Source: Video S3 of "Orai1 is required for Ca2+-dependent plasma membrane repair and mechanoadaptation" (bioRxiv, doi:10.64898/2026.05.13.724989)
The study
The authors use human triple-negative breast cancer cell lines to test whether the caveolae-associated protein EHD2 and the plasma membrane calcium channel Orai1 take part in membrane repair and in responses to mechanical force.

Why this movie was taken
It belongs to the atomic force microscopy experiments, in which a microcantilever with a pyramidal tip presses on one place on a living cell during confocal imaging. MDA-MB-231 cells were transiently transfected with G-GECO1-Orai1 (green), a calcium indicator fused to the N-terminus of Orai1; it brightens when calcium rises in the cytoplasm close to the channel. The video legend mentions no inhibitor. Single panel, green over a grey image that appears to be transmitted light. The general method gives 37 °C, approach at 3 µm/s, maximum force 100 nN and a 20 s hold. No clock, scale bar or mark of the indentation site is visible in the supplied frames; frame interval and indentation time are not given. The dashed border and white handles in the last frame look like software display marks.

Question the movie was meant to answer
Does the Orai1-linked calcium signal change when the cell is indented, and if so where and when?

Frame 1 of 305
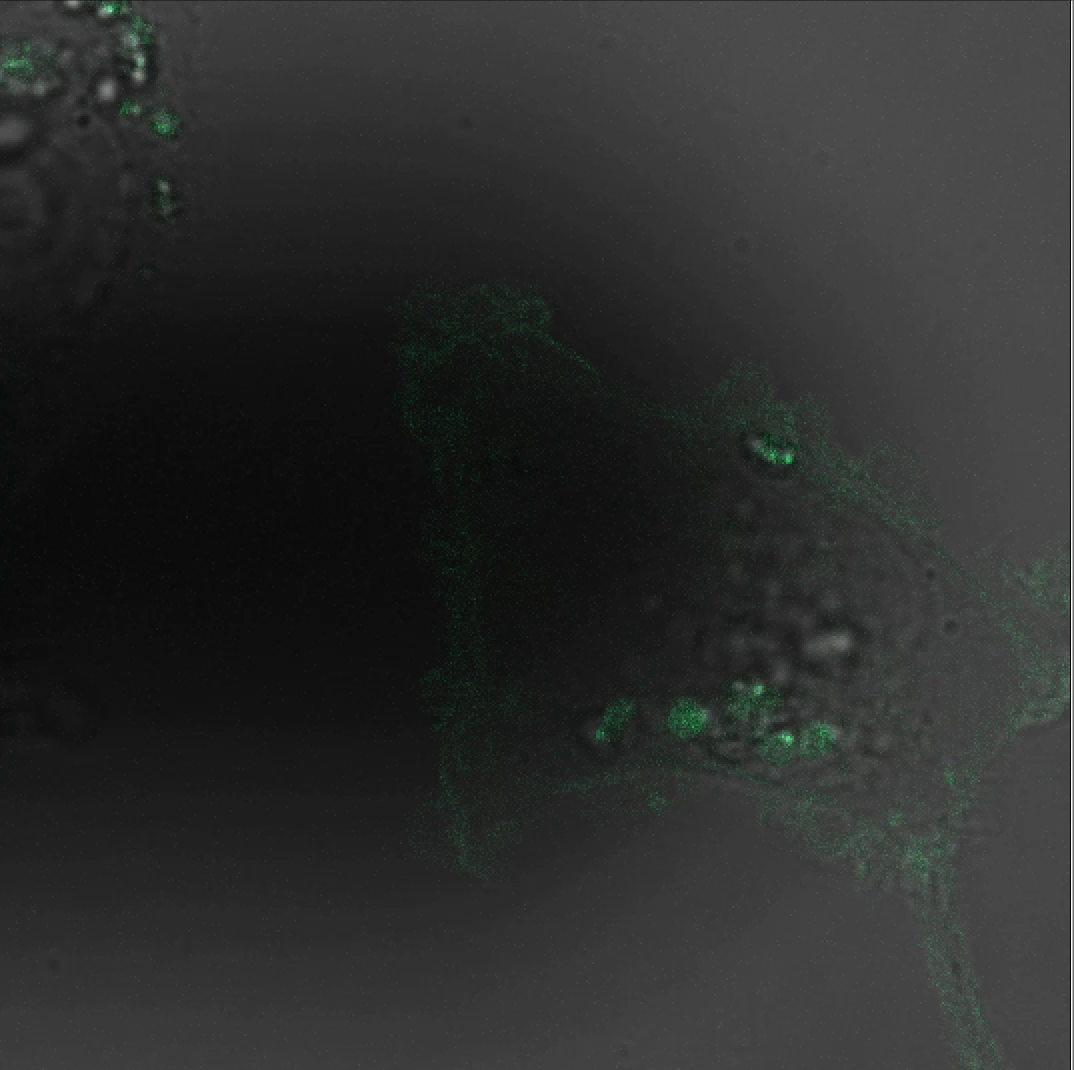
This spread MDA-MB-231 breast cancer cell appears to be at rest, its calcium-selective Orai1 channels probably mostly closed. Cells keep cytosolic calcium near 100 nM against roughly millimolar calcium outside, so even brief channel opening raises it sharply just beneath the membrane. Orai1 classically opens when the ER calcium sensor STIM1 detects emptied stores and binds it at ER–plasma membrane contacts. G-GECO1 sits on the channel's cytosolic N-terminus, within reach of that local rise. Here the reporter only faintly traces the ruffled margins, the broad lamella and a long trailing process, as expected for low calcium, though brightness also depends on how much fusion protein is present.

The brighter rounded bodies in the perinuclear cytoplasm are probably endosomal or lysosomal compartments holding internalised or overexpressed fusion protein; autofluorescence is possible. They are therefore poor evidence of channel activity. A neighbouring cell carries similar bodies.

The broad shadow over part of the cell is probably the cantilever blocking transmitted light, but the contact point and whether force is already applied cannot be told. The press will test whether deforming the membrane and cortex admits calcium through Orai1; store release, other mechanosensitive channels or a membrane tear could also light the reporter.

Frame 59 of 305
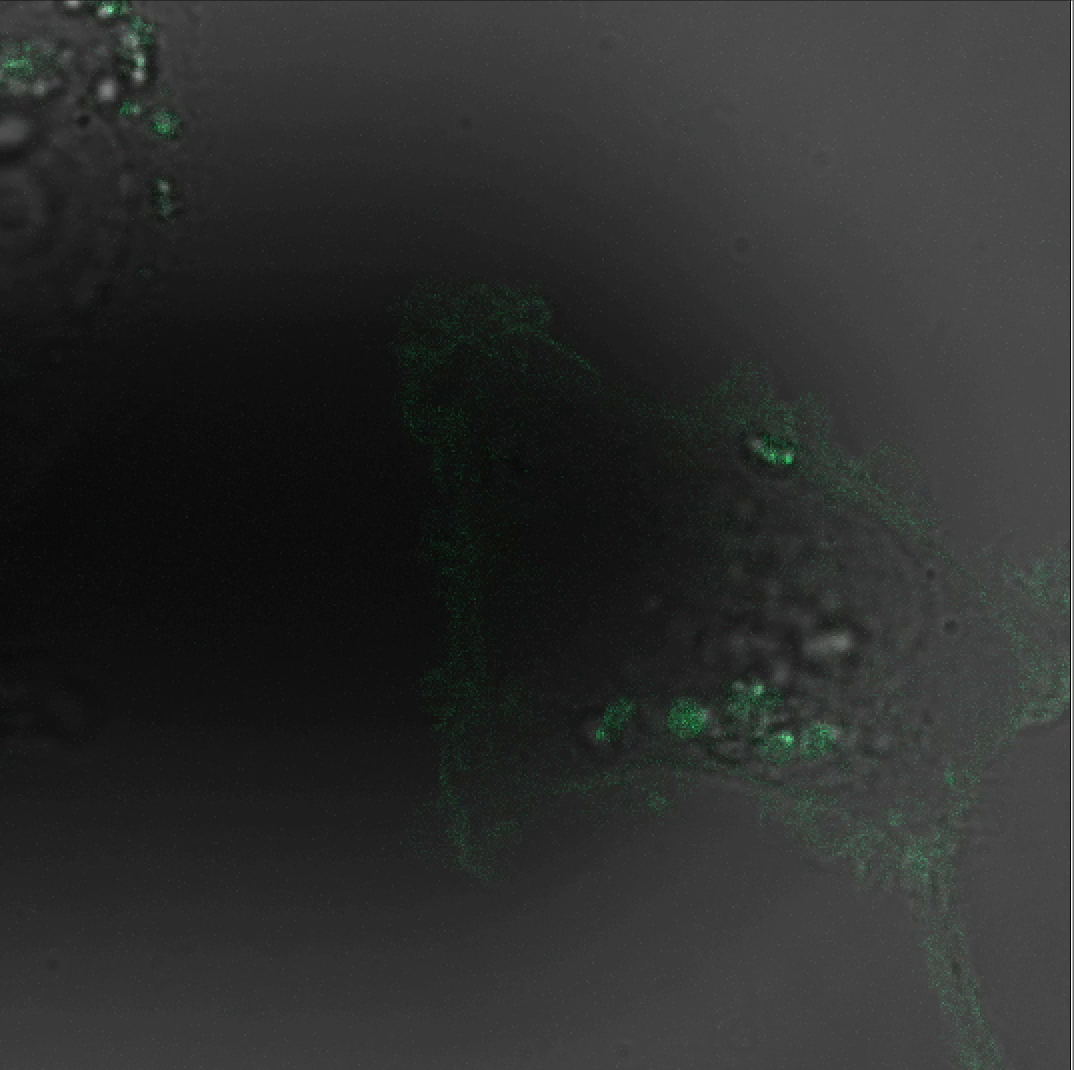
The cell gives no new evidence here: G-GECO1-Orai1 stays faint along the ruffled margins, lamella and trailing process, and every ruffle, perinuclear body and edge of the cantilever's shadow matches frame 1 exactly. The margins of this cell are actively ruffling, so living membrane would hardly freeze so completely; this is probably one acquired image repeated rather than a true steady state.

The resting reading therefore still rests on a single image. Calcium beneath the membrane was probably low when that image was taken, with plasma membrane and ER pumps balancing any leak, but nothing in this interval shows how steady that balance is, whether a brief influx came and went, or whether the lever was moving. The next independent image is needed before this can serve as a baseline.

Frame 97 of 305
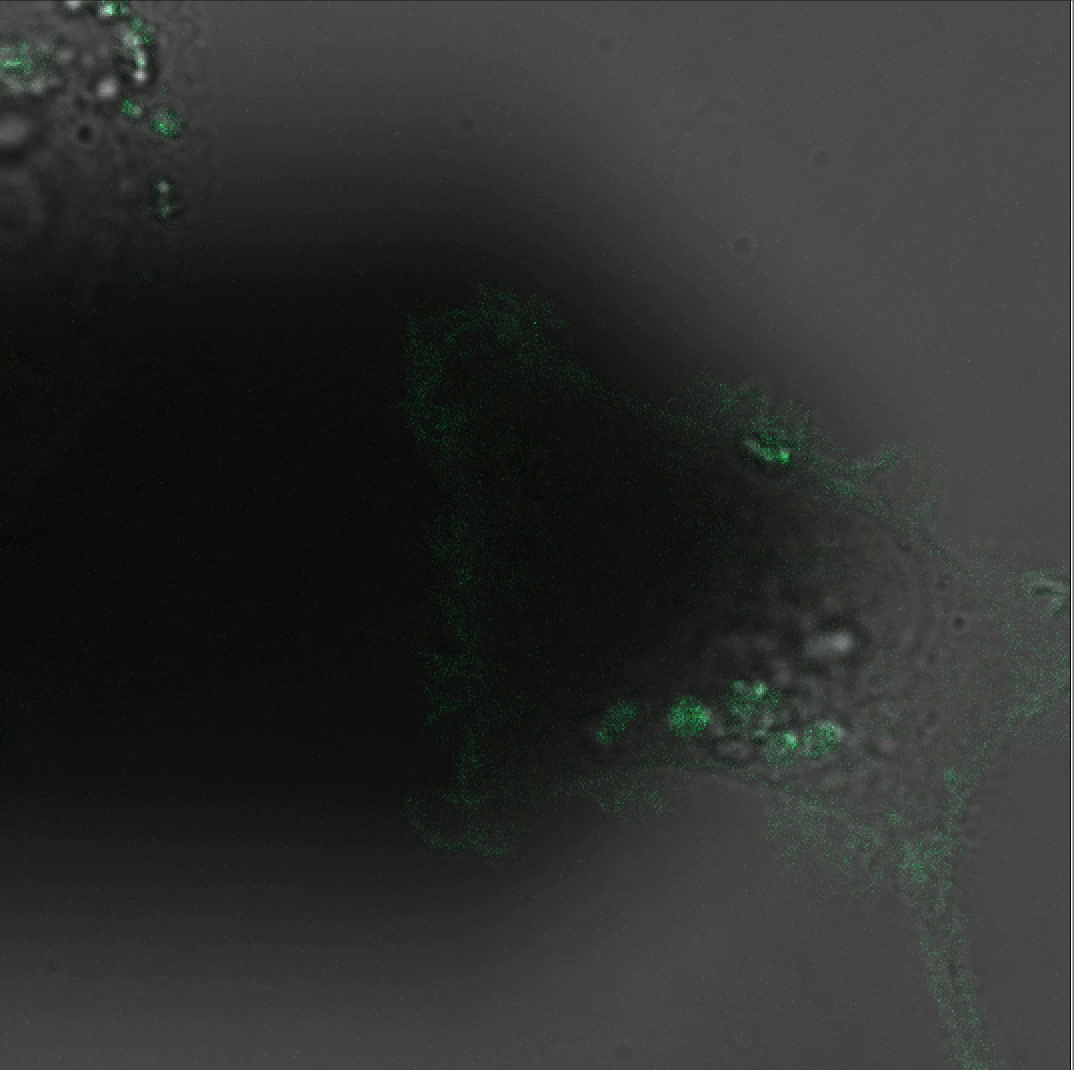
The cell is remodelling its edges while calcium near Orai1 probably stays low. G-GECO1-Orai1 remains as faint as before at every margin, but the membrane it outlines changes shape step by step: the rounded sheet beyond the bright peripheral body gathers its edge into a narrow projection, the lamella's far corner opens into a small rounded fan, a lobe spreads at the base of the trailing process, and a distinct fold rises on the margin beside the second process, cut off by the field edge. Branched actin assembly driven by Rac and Arp2/3 typically produces such ruffles in migrating cells, and probably does so here. Because the margin was already ruffled, this looks like ongoing motility rather than a response to force.

The cantilever's shadow deepens and its edge sharpens progressively, so the lever is probably descending toward the cell. Contact still cannot be confirmed: the perinuclear bodies barely shift and the cell body shows no clear distortion. If the tip is still above the membrane, the steady reporter provides the baseline and shows that ruffling alone does not noticeably brighten it.

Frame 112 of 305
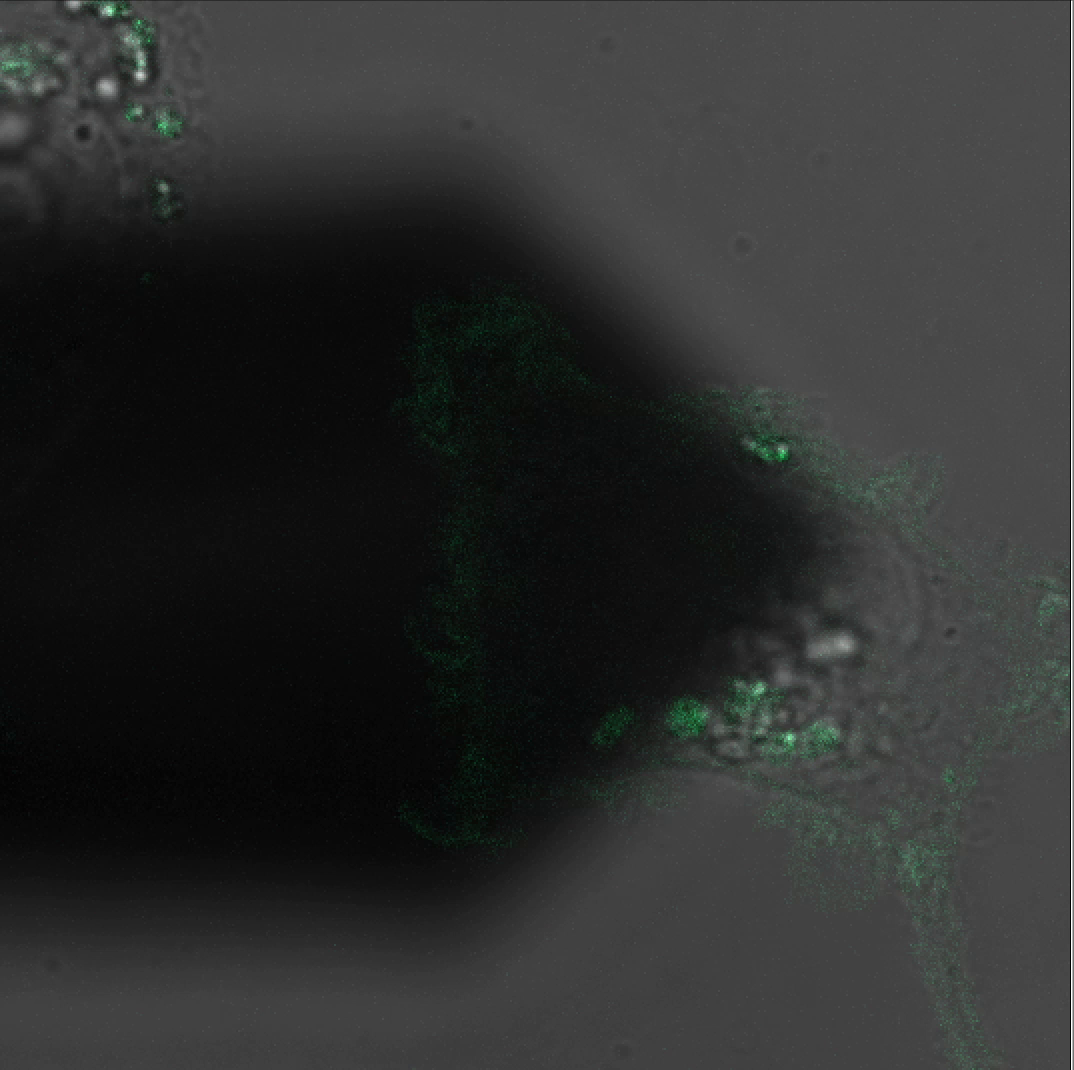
The cell keeps calcium near Orai1 low while its actin-rich edges go on remodelling. G-GECO1-Orai1 shows no flash and no spreading rise. The narrow projection beyond the bright peripheral body first lengthens and folds, then broadens into a low sheet, and the scalloped ruffle beside that body flattens. The slightly denser reporter in this new sheet probably comes from overlapping or folded membrane carrying more fusion protein, since it follows the ruffle's shape and nothing spreads inward. Cycles of actin assembly and ruffle collapse would explain this without added force.

The cantilever's outline sharpens further and its end now covers more of the cell body beside the perinuclear bodies, consistent with continued descent. Those bodies keep their arrangement apart from slight changes in the outermost one, and no dimple or retraction is visible, so indentation still cannot be established. If the tip has made light contact, it has not yet triggered detectable calcium entry, whether through Orai1 or a membrane tear.

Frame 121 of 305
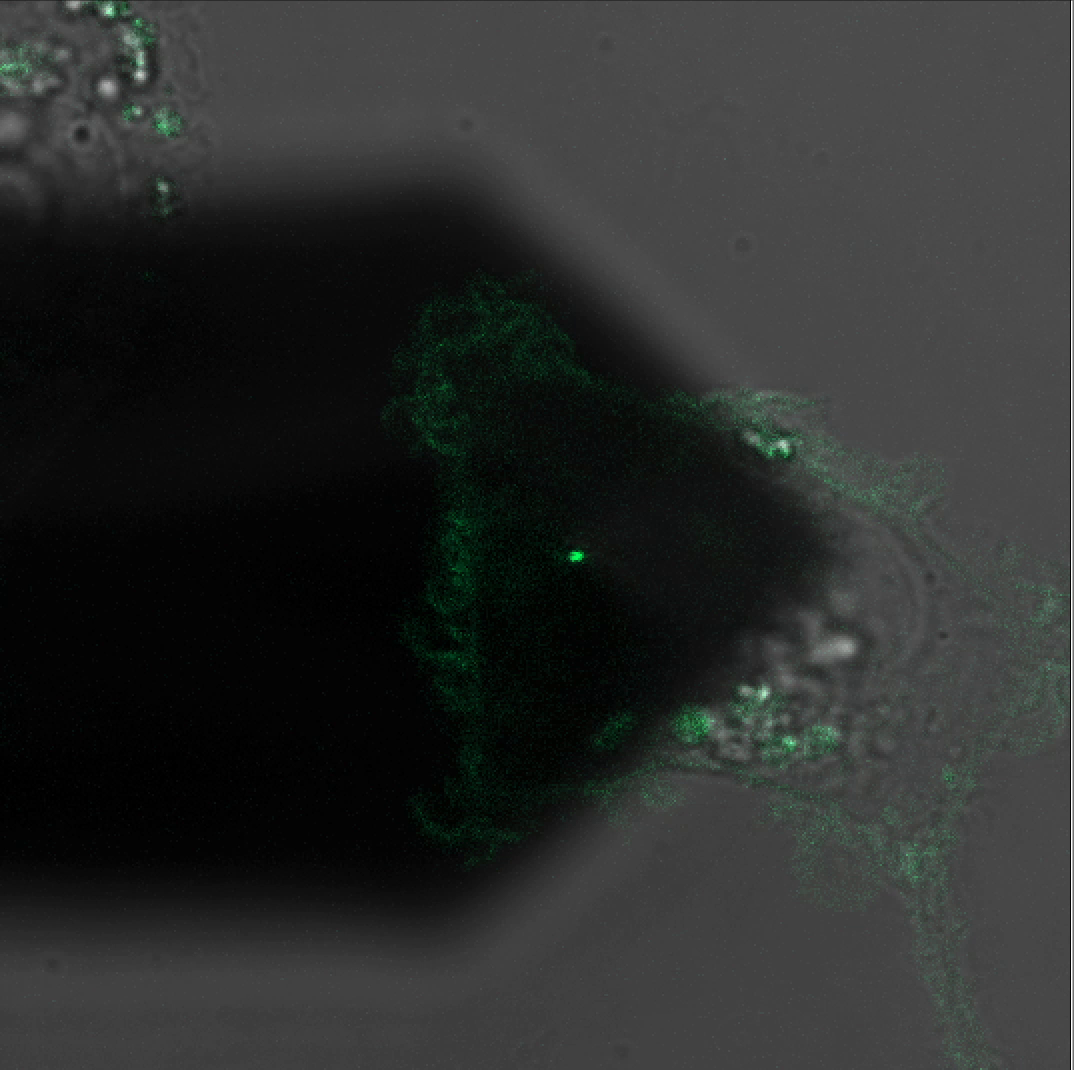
The tip has probably just reached the cell, and the first calcium rise appears close to it. The reporter is still faint at frame 118, but in the next acquired image an intense, compact spot stands in the previously dim lamella beneath the lever. The perinuclear bodies shift slightly while the neighbour's do not, as if this cell body has been pushed. G-GECO1-Orai1 more than doubles along the lamella's ruffled far margin and roughly doubles across the lamella's interior, rises less along the concave margin, and hardly changes on the trailing process.

This graded pattern suggests that calcium is entering near the contact, through Orai1, other stretch-sensitive channels or a small tear, and has not yet reached distant membrane. The brightened region lies largely beneath the lever, so reflected light or a focus change could contribute, but empty ground under the lever does not brighten and the lever's earlier approach raised the signal only slightly. The perinuclear bodies do not brighten comparably, so the change is not a uniform gain in signal.

The spot itself could be confined calcium entry or light reflected from the tip apex. A calcium response should spread or decay over time, whereas a reflection should follow the tip.

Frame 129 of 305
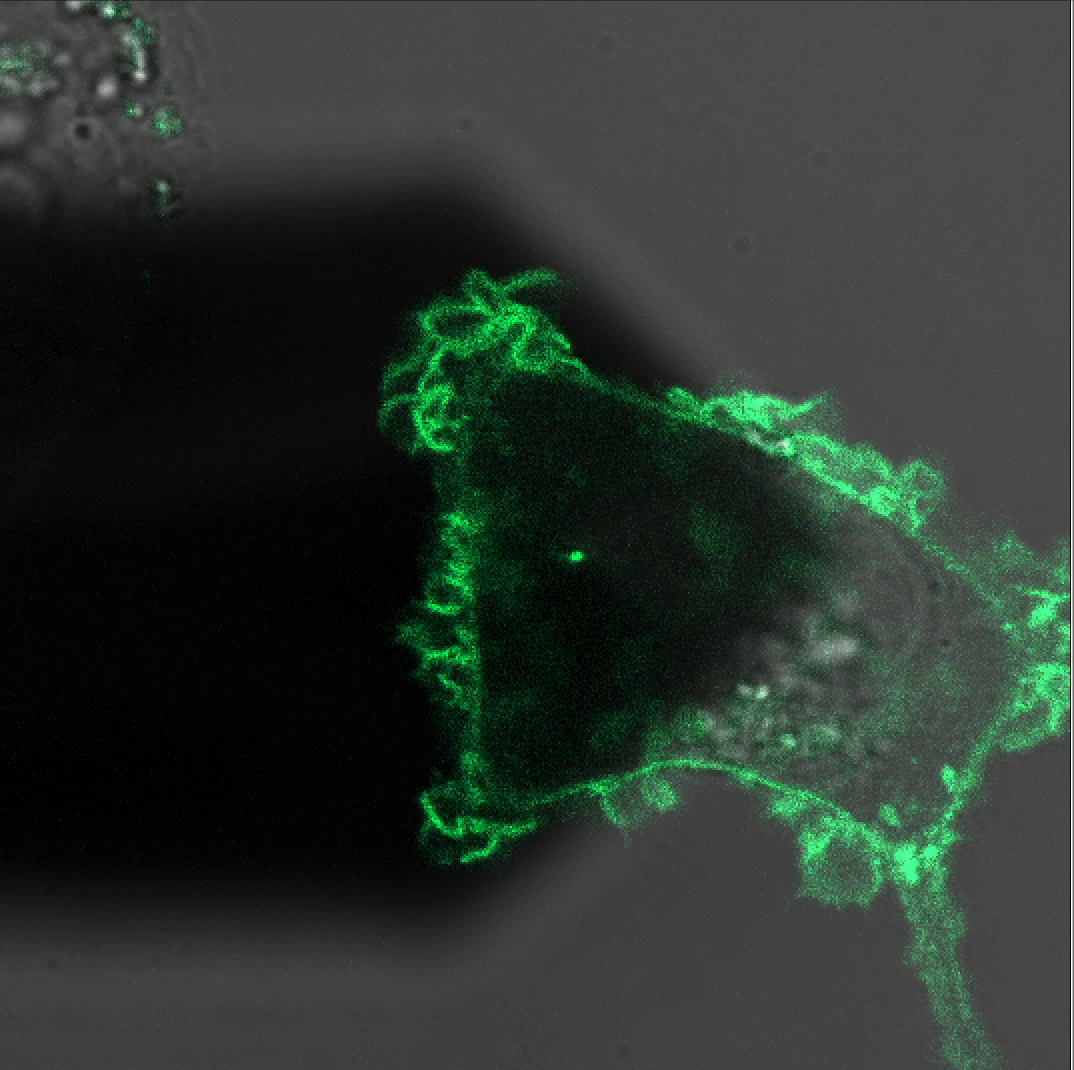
Calcium beneath the membrane has now risen across the whole cell, most strongly near the contact. G-GECO1-Orai1 brightens about twelvefold along the lamella's far margin, about ninefold at the base of the trailing process and only about fourfold along the process's farthest visible stretch; the cell interior brightens too. Much of this lies well outside the lever's shadow and the neighbouring cell does not respond, so neither a general gain change nor lever reflection explains it. The perinuclear bodies mainly lose contrast as the cytoplasm around them brightens; a small focus shift may add some sharpness.

The gradient fits a rise that starts near the pressed site and spreads outward. Influx through Orai1, other mechanosensitive channels or a small tear has probably supplied it, with diffusion and perhaps IP3-driven ER release carrying it to distant membrane. Because the sensor reports calcium near Orai1 whatever its source, this does not prove that Orai1 itself opened. The lobes along the margin were already faintly present, so they are mostly revealed rather than new blebs.

The compact spot stays fixed and unspread, which does not fit confined calcium entry; it is more likely reflection from the tip, marking the contact.

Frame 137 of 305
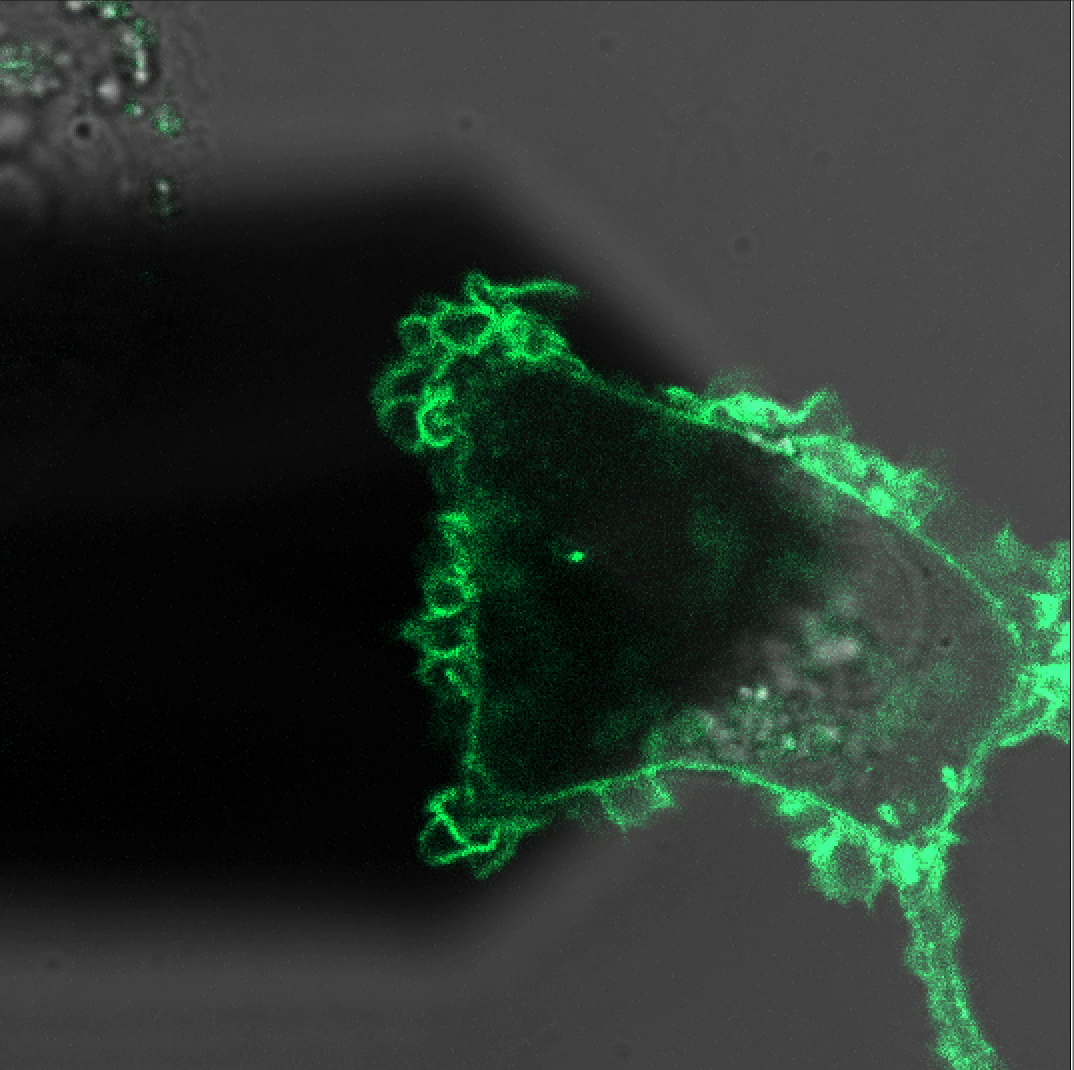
The calcium rise has now reached the far end of the cell, while near the contact it has almost levelled off. G-GECO1-Orai1 gains only about 5% along the lamella's far margin, but it rises by about a quarter at the base of the trailing process and roughly triples along the process's farthest visible stretch. The distant membrane is catching up with the pressed region, as expected if calcium, or a signal that releases it, spreads outward through the cell; narrow, slowly filling geometry in the process could add to the delay. The neighbouring cell does not follow. Sensor and display may be near their upper limit in the brightest folds, so a plateau there need not mean steady calcium. The sustained level fits continuing influx, perhaps with store release now recruiting Orai1 through STIM1, but a slow leak through a small tear would look similar.

The cell edge also remodels: the lobe beside the trailing process folds into a denser, more compact shape, and far-corner ruffles curl into rounder loops. Calcium-stimulated actomyosin contraction could contribute, but these edges were already active. The main outline holds, without gross retraction, and the fixed spot further favours tip reflection.

The image is unchanged until 137, probably because acquired images are repeated, so the abrupt steps, including the earlier onset, cannot give true response speeds.

